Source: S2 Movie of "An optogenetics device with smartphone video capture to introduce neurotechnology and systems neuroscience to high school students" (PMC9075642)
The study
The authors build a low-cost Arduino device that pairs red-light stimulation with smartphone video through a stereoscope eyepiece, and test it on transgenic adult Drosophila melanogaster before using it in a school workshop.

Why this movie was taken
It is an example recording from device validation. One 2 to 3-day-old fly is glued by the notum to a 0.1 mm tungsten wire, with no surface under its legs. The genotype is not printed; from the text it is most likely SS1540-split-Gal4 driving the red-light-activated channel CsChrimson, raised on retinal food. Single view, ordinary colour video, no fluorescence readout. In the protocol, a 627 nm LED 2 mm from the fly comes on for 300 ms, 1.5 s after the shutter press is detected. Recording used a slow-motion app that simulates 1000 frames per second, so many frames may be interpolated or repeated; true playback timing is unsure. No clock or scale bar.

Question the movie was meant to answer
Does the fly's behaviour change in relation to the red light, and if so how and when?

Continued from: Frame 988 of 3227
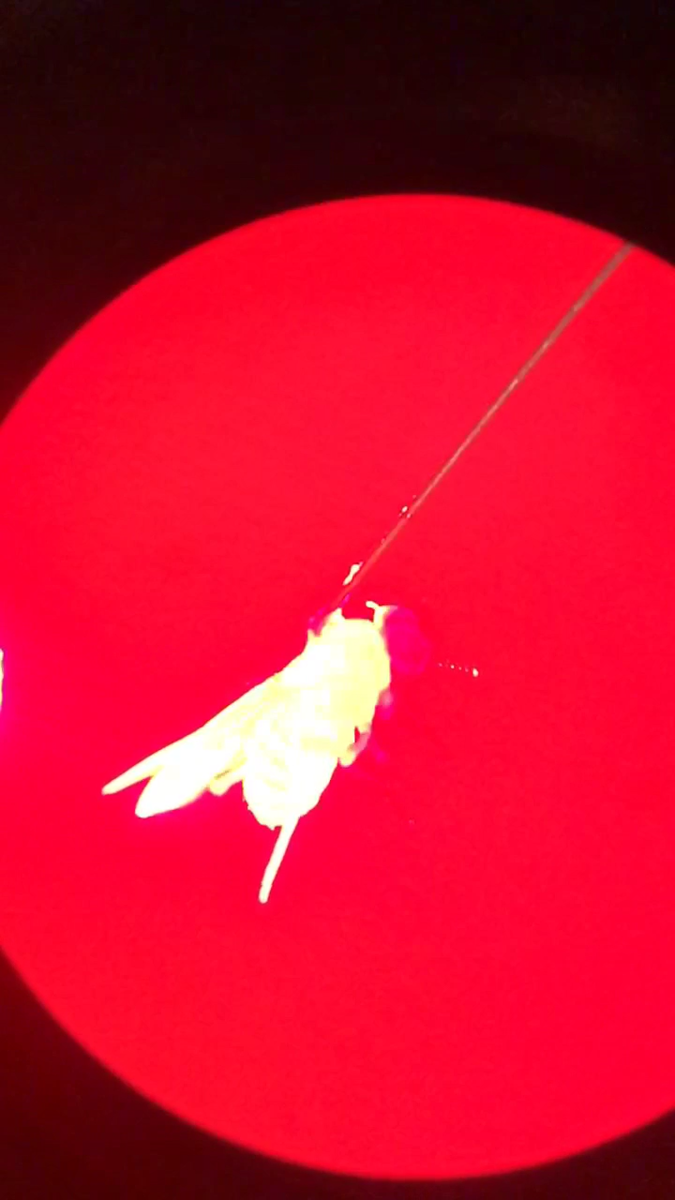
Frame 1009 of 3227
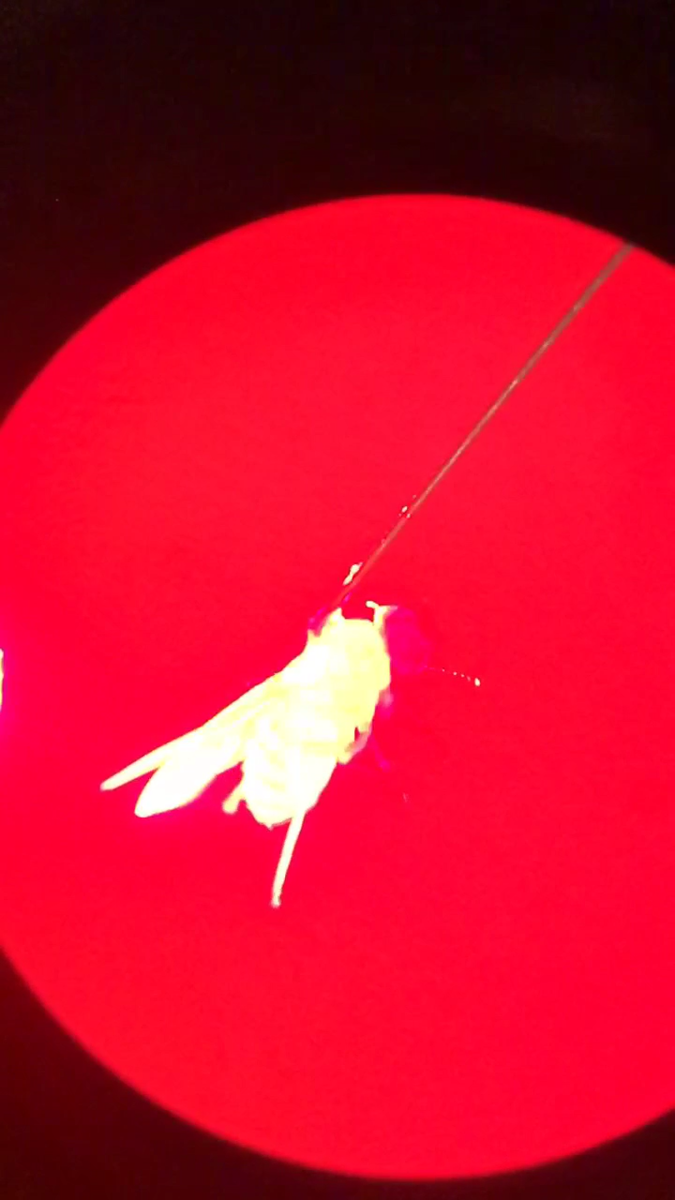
The fly keeps its wings parted without beating them while its hind legs make small, slow adjustments, so continued red light still has not started flight. The leg extended below the abdomen stays straight but swings gradually forward, toward the head. Over the same frames, the small leg-like segment at the ventral wing edge moves away from the wing and stands out in the gap beside the abdomen. It is probably the end of the other hind leg.

The wings barely shift as this segment withdraws, which weakens the idea that its visible tip was propping them. Wing-hinge muscles or the hinge's own resting mechanics may hold them, although a hidden part of the leg could still touch. The bent middle leg and a foreleg both show as faint traces held out beneath the thorax, and the foreleg tip before the face sinks slightly.

Metathoracic motor circuits are probably making postural corrections, as expected after a burst of CsChrimson-driven activity, a startle or ordinary struggling. With the hind legs still not drawn up, there is no flight posture.

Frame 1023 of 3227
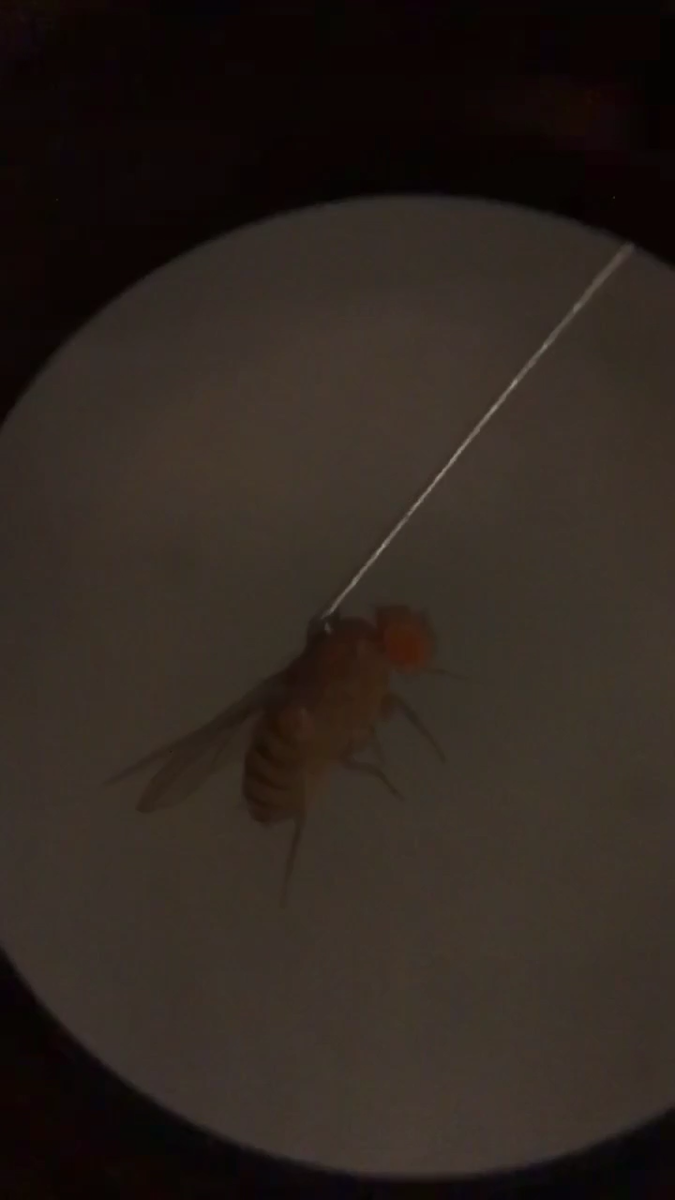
The red pulse has ended, and the fly keeps its posture across the switch-off: the wings stay parted off the abdomen without beating, and the hind leg stays extended below it. CsChrimson, if present, would stop being driven now, but its channels close over roughly tens of milliseconds and downstream activity can outlast them, so an unchanged posture this soon does not separate light drive from a voluntary hold. Jumps at light-off are reported in free flies after DNp09 activation (PMC6135764); nothing of that kind shows here, although a tethered fly has no ground to push from.

Ordinary light shows a foreleg and a bent leg, probably a middle one, extended beneath the thorax, in the places where faint traces lay during the pulse.

Light lasted about 300 frames, matching the 300 ms protocol if frames are near 1 ms. The abrupt leg and wing movement then began roughly 70 to 85 ms after onset, with interpolation limiting precision. That fits circuit-mediated CsChrimson drive, but also visual startle or spontaneous movement. No flight occurred during the pulse.

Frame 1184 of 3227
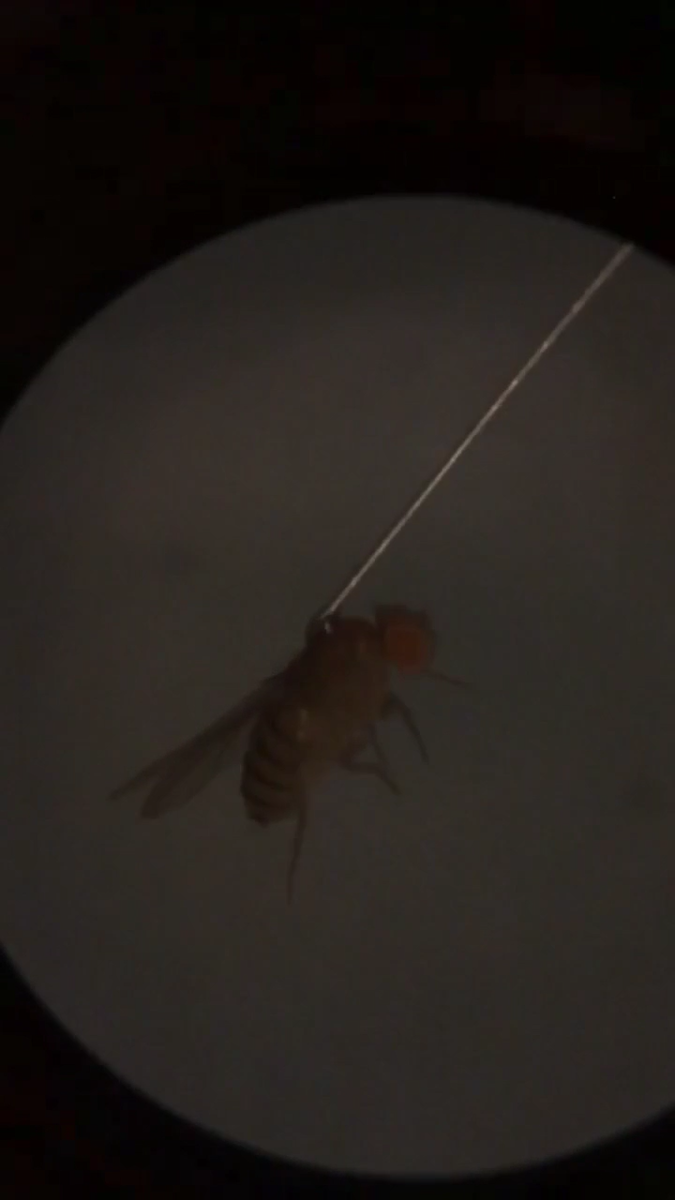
The fly stays nearly still after the red pulse. Its wings remain off the abdomen without beating, the hind leg stays extended below it, and the middle leg keeps its bend. Only small, gradual changes appear: the foreleg beneath the thorax flexes slightly toward the body, and the more dorsal wing sinks by about 2 degrees, bringing the wing tips closer together. The foreleg in front of the face barely changes. Low-level prothoracic motor activity could explain the foreleg, and slow relaxation at the wing hinge the wing.

If frames are near 1 ms, this hold has lasted roughly 160 ms, longer than CsChrimson current should persist after light-off. Direct channel drive is therefore unlikely to be maintaining the posture. Tonic motor output, lingering circuit activity or passive joint mechanics could do so. There is no flight and no clear movement triggered by light-off, but the baseline also included slow stretches, so this quiet alone cannot separate CsChrimson from startle or spontaneous behaviour.

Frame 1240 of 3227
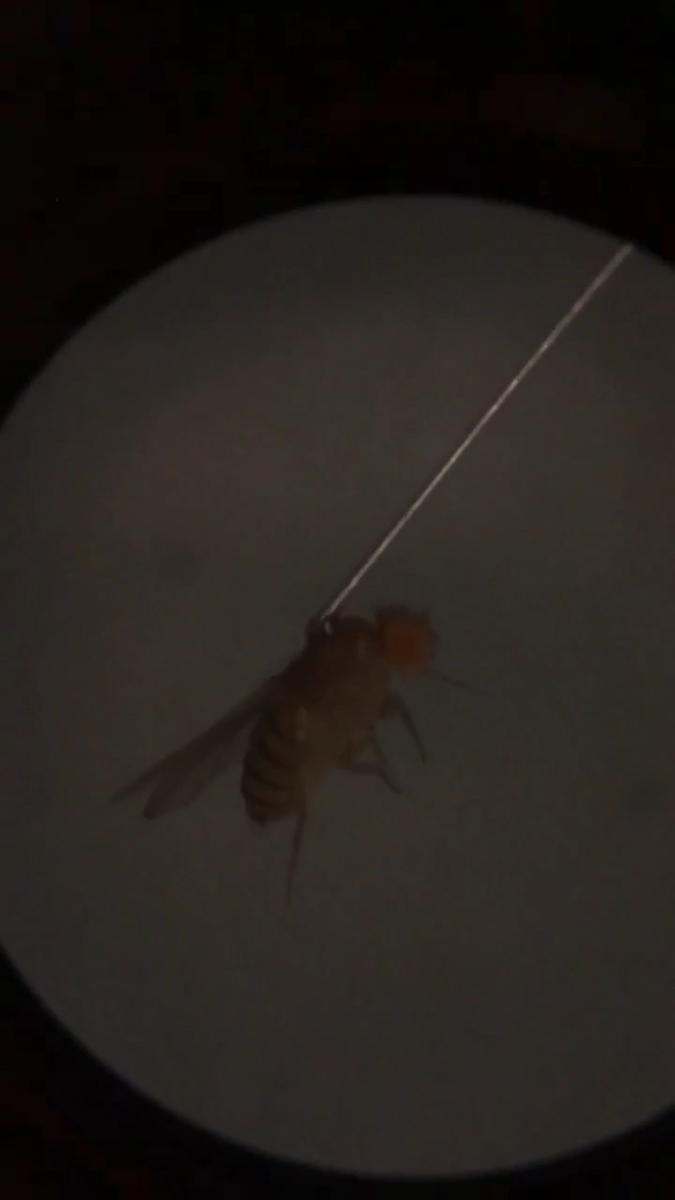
The fly holds the same posture, with no visible leg movement and no wingbeat: the wings stay displaced off the abdomen, the hind leg hangs extended, and the middle leg and forelegs keep their bends. The more dorsal wing still sinks, but by only about half a degree, so the slow hinge relaxation suggested earlier is nearly finished.

If frames are near 1 ms, the quiet has now lasted about 200 ms after light-off. In the baseline the legs moved in bouts and, even in its slowest stretches, posture changed visibly over any 60 frames; here it hardly changes at all, despite enough contrast to see the legs. The leg motor circuits therefore look quieter than at any time before the light. This could be freezing after CsChrimson drive of DNp09, if that is the line, freezing after a visual startle, or an unusually long rest between bouts. Steady tonic muscle drive or passive joint stiffness could each maintain the posture.

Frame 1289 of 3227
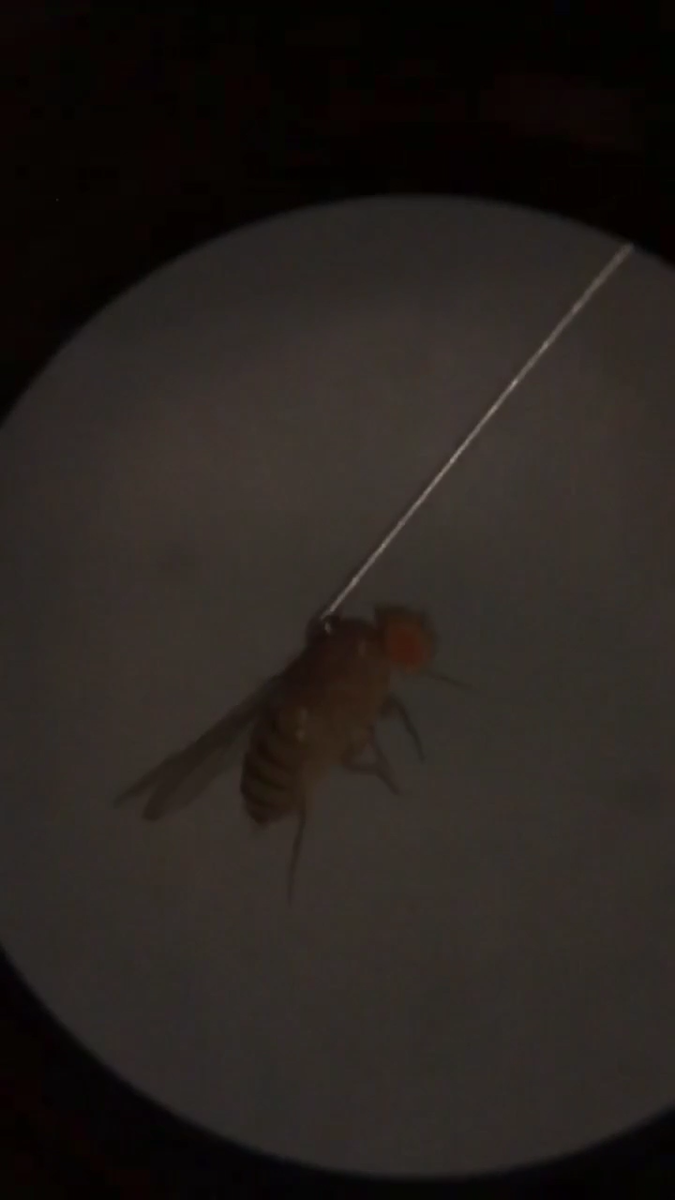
The fly still holds its post-pulse posture, with no clear leg movement and no flight: the wings stay displaced off the abdomen without beating, the hind leg hangs extended, and the middle leg and forelegs keep their bends. The foreleg in front of the face may look marginally shorter, but a difference that small is within the uncertainty of this dim image.

If frames are near 1 ms, the quiet after light-off has now lasted about 270 ms, almost as long as the pulse itself. CsChrimson current should have decayed well before this, so there is no sign of a delayed, light-off or rebound response in the parts followed. The steady posture is probably kept by low tonic motor output or passive joint stiffness, which look the same here. The hold still cannot separate the aftermath of optogenetic drive from startle-related freezing or ordinary rest.

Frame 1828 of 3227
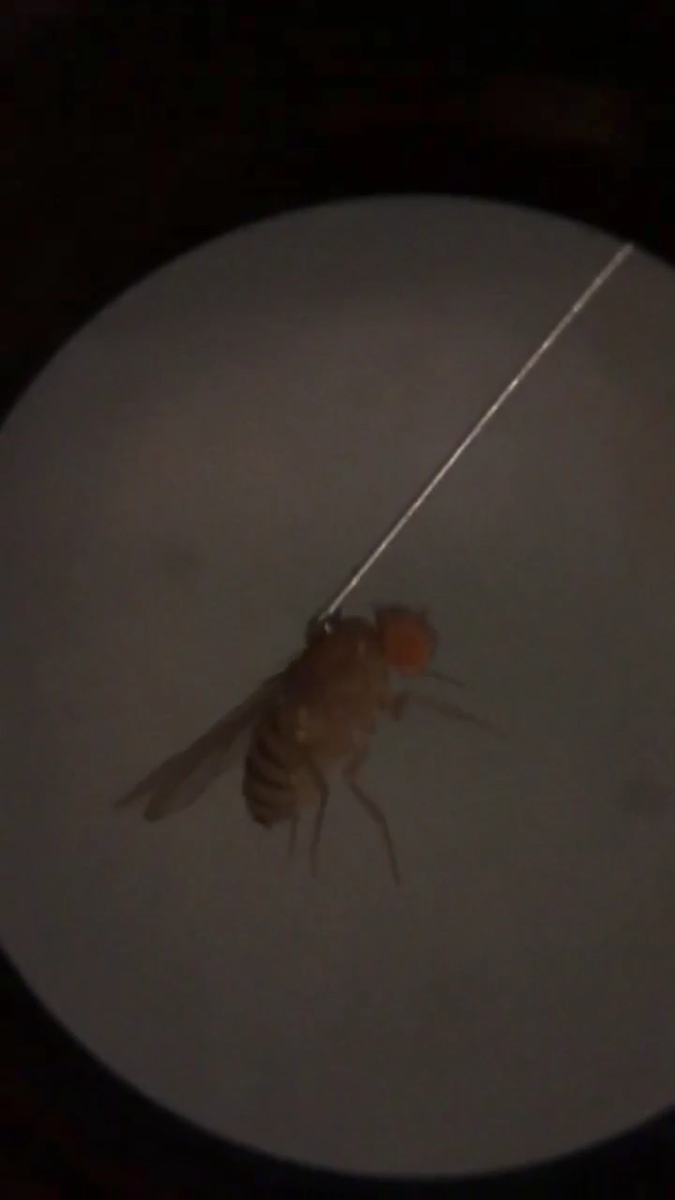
The fly's legs are active again, with no red light visible, so the quiet after the pulse was a pause. It lasts well into this interval: posture hardly changes until about 580 ms after light-off, if frames are near 1 ms. A foreleg then unfolds slowly, sweeps forward, tucks beneath the head and reaches out again, bent near its base. The middle leg straightens and the hind leg that hung extended swings slightly forward and flexes. Next, a long leg stretches down under the thorax, is drawn up into a bend and straightens again, while a second leg shows beside the abdomen.

Several leg neuromeres are probably active together, with the prothoracic one visibly first. With no foot contact, this could be searching or walking-like stepping in air, but leg overlap prevents assigning a gait.

The wings stay off the abdomen without beating, so changing leg positions do not move them, which weakens leg support as the cause.

This activity comes too late for direct CsChrimson current and resembles the spontaneous baseline. A pause this long was not seen before the light, so it may be an after-effect of DNp09 drive or of startle, or a chance rest.

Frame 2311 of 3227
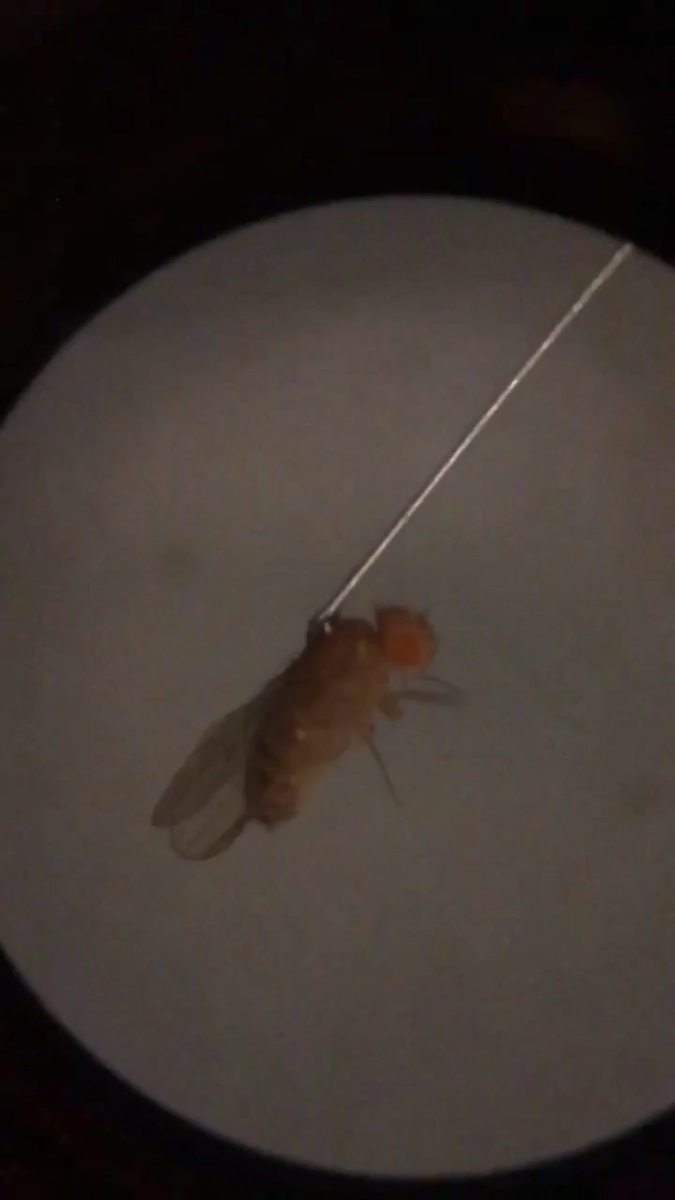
Without visible red light, the fly brings its wings back down over the abdomen, in a posture much like the one just before the pulse. Leg movements continue through most of the interval with the wings raised, and the hind leg below the abdomen is drawn out of view. A thin leg, probably a far-side hind leg, then appears over the dorsal edge of the wings and moves back along it. As it does so, the wings swing ventrally over about 25 frames, turn to show their flat surfaces, and settle with their blades apart and no beating blur. A thin dark segment shows between wing and abdomen tip near the end, and the abdominal bands become partly obscured. Meanwhile the forelegs draw together before the face.

This order, the same as before the pulse, suggests hind legs are pressing the wings down, as in wing grooming, although rotation by hinge muscles remains possible. The raised position may then be where the wings rest when no leg presses them, so their swing during the pulse could be grooming being interrupted, by CsChrimson drive or by startle, or simply ending.

If frames are near 1 ms, the wings drop about 1.2 s after light-off, too late for direct channel current and most likely spontaneous.

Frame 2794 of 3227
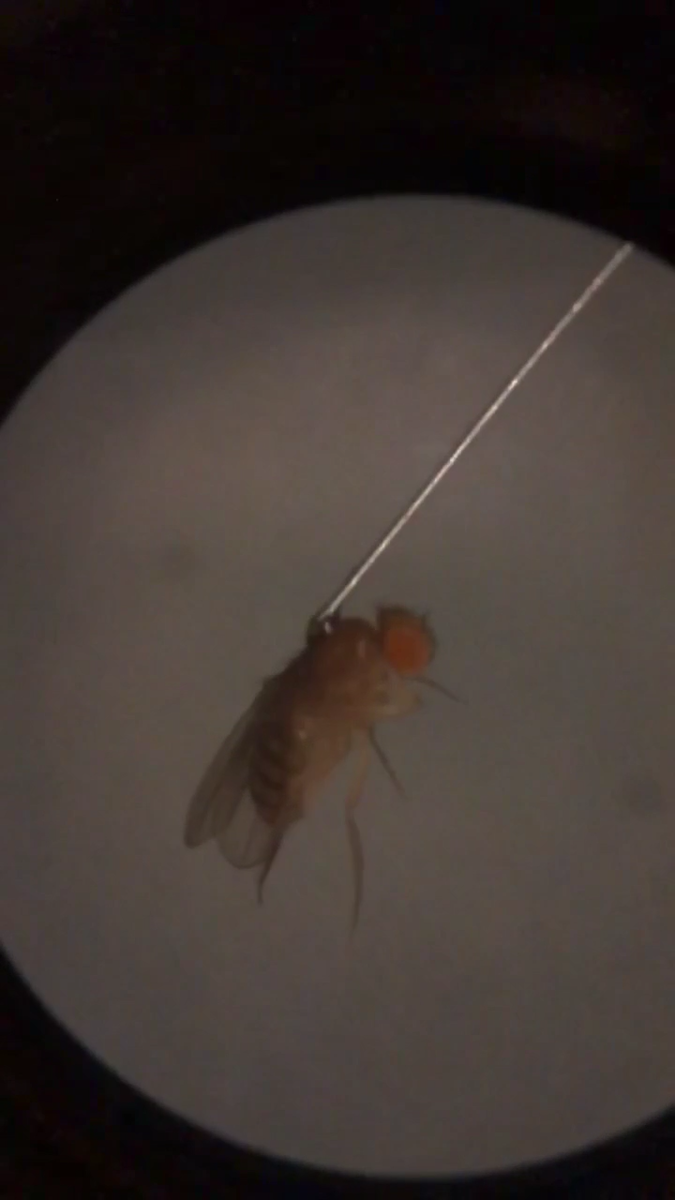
The fly releases its wings, lowers them again, and cycles one leg in the air, with no red light visible and no flight. Early in the interval the wings swing off the abdomen within about 12 frames, as a hind leg that had reached past their ventral margin is left hanging below the abdomen. That is the same abrupt release seen in the baseline and during the pulse. About 120 frames later a leg sweeps over the dorsal wing edge and the wings swing down again, and they are then pushed further ventrally than before. Soon after, a leg stands above the dorsal edge for some 50 frames and a hind leg lies along the wings past the abdomen tip. Repeated lowering preceded by the same leg movement supports wing grooming.

In the later part a long leg under the thorax, probably a middle leg, unfolds downward, is drawn up out of view, then extends again about 120 frames later, near 8 Hz if frames are near 1 ms. Two extensions do not establish a rhythm, but a leg pattern-generating circuit in the ventral nerve cord could produce them without ground contact. The short straight leg barely moves.

The leg cycling comes about 1.6 to 1.8 s after light-off, so it is most likely spontaneous rather than CsChrimson-driven.

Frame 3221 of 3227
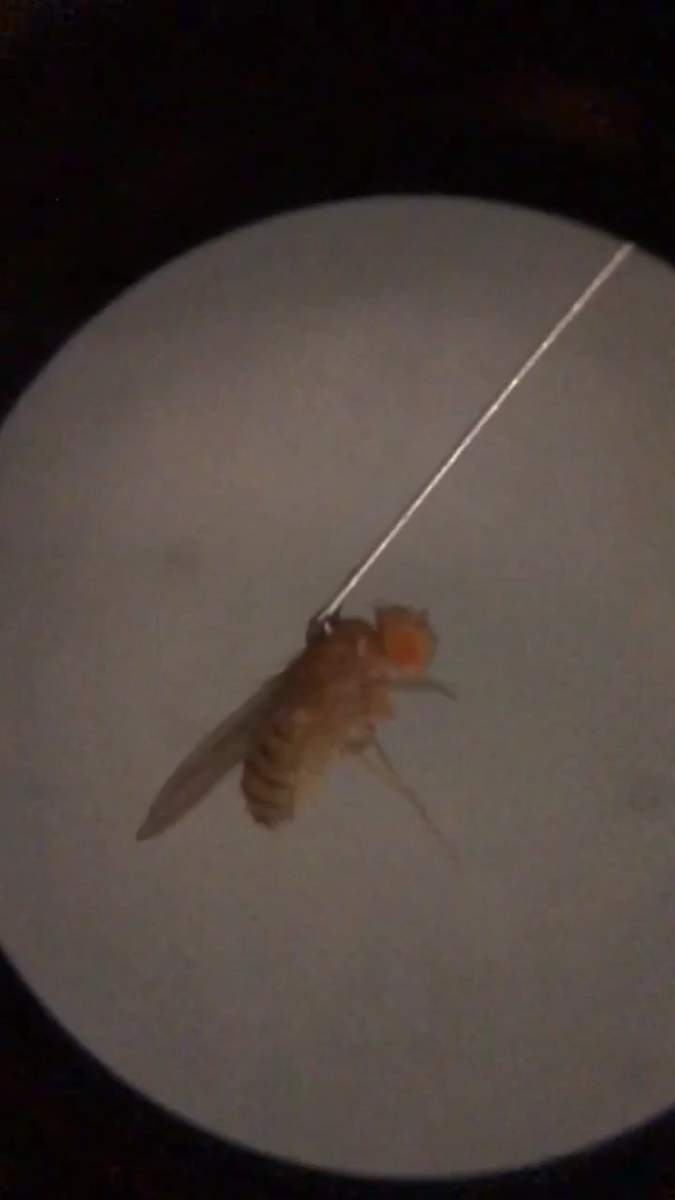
The fly releases and lowers its wings again without flying, and no red light is visible. The wings start pressed down, then spring off the abdomen within about 6 frames, while the hind leg that lay along them swings out below the abdomen tip. They stay raised for roughly 100 frames. A blurred leg then sweeps back over their dorsal edge, and over about 20 frames the wings swing ventrally to show separate, flat blades, before ending raised with the hind leg gone from the abdomen tip. Wingbeats would take roughly 5 ms each in flying flies, and these are single moves rather than a continuing beat, so this is not flight. Meanwhile a middle leg unfolds and bends below the thorax.

The hind leg visible at the abdomen tip barely moves as the wings drop, so the leg above the dorsal edge, probably the other hind leg, is the likely pusher. This supports wing grooming, although hinge muscles could help.

About 2 s after light-off, this is probably spontaneous. The raised wings and leg movements seen during the pulse thus also occur without it: behaviour changed during the light, but this single trial cannot attribute that to CsChrimson. Repeated trials and flies without retinal would help separate optogenetic drive from visual startle and spontaneous grooming.

